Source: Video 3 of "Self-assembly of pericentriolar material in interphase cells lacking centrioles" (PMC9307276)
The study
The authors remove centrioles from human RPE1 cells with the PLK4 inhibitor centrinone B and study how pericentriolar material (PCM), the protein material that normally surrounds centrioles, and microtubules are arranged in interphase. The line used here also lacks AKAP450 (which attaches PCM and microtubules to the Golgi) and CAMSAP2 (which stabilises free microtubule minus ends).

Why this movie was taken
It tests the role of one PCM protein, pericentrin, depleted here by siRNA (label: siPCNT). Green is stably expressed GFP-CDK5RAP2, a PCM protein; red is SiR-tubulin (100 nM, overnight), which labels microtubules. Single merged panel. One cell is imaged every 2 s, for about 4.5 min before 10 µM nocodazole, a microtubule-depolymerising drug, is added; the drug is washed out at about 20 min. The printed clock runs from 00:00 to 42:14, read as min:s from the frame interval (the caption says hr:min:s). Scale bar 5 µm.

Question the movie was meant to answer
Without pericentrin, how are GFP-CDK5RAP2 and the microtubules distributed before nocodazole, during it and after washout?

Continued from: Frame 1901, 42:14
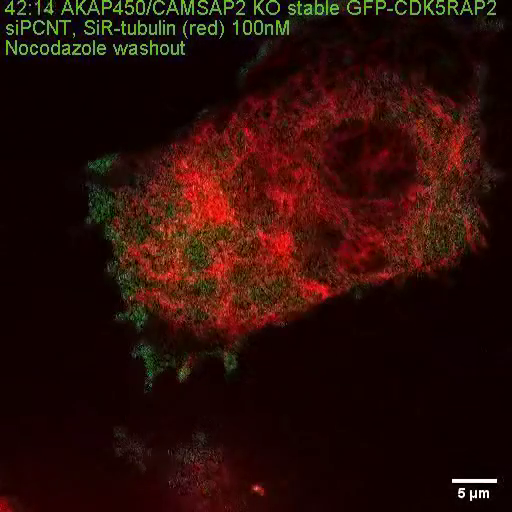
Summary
This RPE1 cell maintains interphase microtubules without a visible organising centre. AKAP450 and CAMSAP2 are knocked out, pericentrin is targeted by siRNA and centrioles are presumably absent. Before the drug (00:00 to about 04:36), microtubules form a dense, non-radial network, GFP-CDK5RAP2 is diffuse and grainy, and the narrow end retracts by about 5 µm, taking its microtubules with it. Nocodazole, which keeps tubulin dimers from sustaining growth, clears a lower patch by 07:12, then isolates and removes the broad-lobe array. The nuclear filaments and most of the perinuclear collar are gone by 11:28. Almost no polymer remains at 16:48, when the cell contracts, probably through actomyosin. After washout, near 19:40, the cell ruffles by 24:32 but shows only spots and short streaks until about 33:36. Filaments then multiply at many sites and form a dense, patchy network by 42:14. Scattered nucleation, on dispersed γ-tubulin complexes or surviving fragments, probably explains this pattern. The brief disappearances at 08:10, 20:26 and 24:36 are focus losses, not biology.

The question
The movie answers this for one cell. Before nocodazole, microtubules are non-radial and CDK5RAP2 is dispersed (00:00, 01:52). During treatment, most polymer disappears while CDK5RAP2 stays almost entirely diffuse (08:16, 11:28, 16:48). After washout, microtubules return slowly and without an aster, and no large CDK5RAP2 cluster assembles (19:44, 24:42, 33:36 to 42:14). Clustering is not completely absent: a faint CDK5RAP2 focus sits on one tubulin spot beside the nucleus during the drug, and a small punctum marks another spot in the broad lobe at about 25:20 to 32:00. Neither becomes an organising centre. In the companion movie of the same line without pericentrin siRNA (Video 2), a bright cluster shows through dense microtubules and breaks into distinct puncta in nocodazole, so tubulin is unlikely to be hiding such a cluster here. This fits pericentrin being needed to compact PCM and focus microtubules. Single cells, without a measure of depletion, cannot establish cause.

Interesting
1. The cell ruffles minutes before filaments are resolved (24:32 versus 33:36), reversing its earlier contraction. Unresolved polymerisation could activate Rac1, or RhoA could simply relax as the drug leaves. I am fairly sure of the order, though focus shifts affect visibility, but unsure of the cause. Rac1 and RhoA biosensors, with EB3 to detect early growth, would test it.

2. Nocodazole deepens a gap between the nucleus and the outer lobe array (08:42). Minus-end loss without CAMSAP2, or breakage, could produce this. I am moderately sure of the pattern and unsure of the mechanism. CAMSAP2 rescue and imaging of single microtubule ends would test it.

3. Resolved regrowth takes about 14 minutes, and pericentrin loss alone is unlikely to explain that. In the companion movie of a pericentrin-depleted cell that keeps CAMSAP2 (Video 7), CDK5RAP2 is also diffuse, yet scattered filaments return about 5 minutes after washout. Missing CAMSAP2 could slow recovery by leaving new minus ends unstable, but slow drug removal, dye and focus limits could too. I am fairly sure of the difference between these two cells and unsure of its cause. Pericentrin-depleted cells with and without CAMSAP2, washed identically and fixed over time with γ-tubulin staining, would separate these.

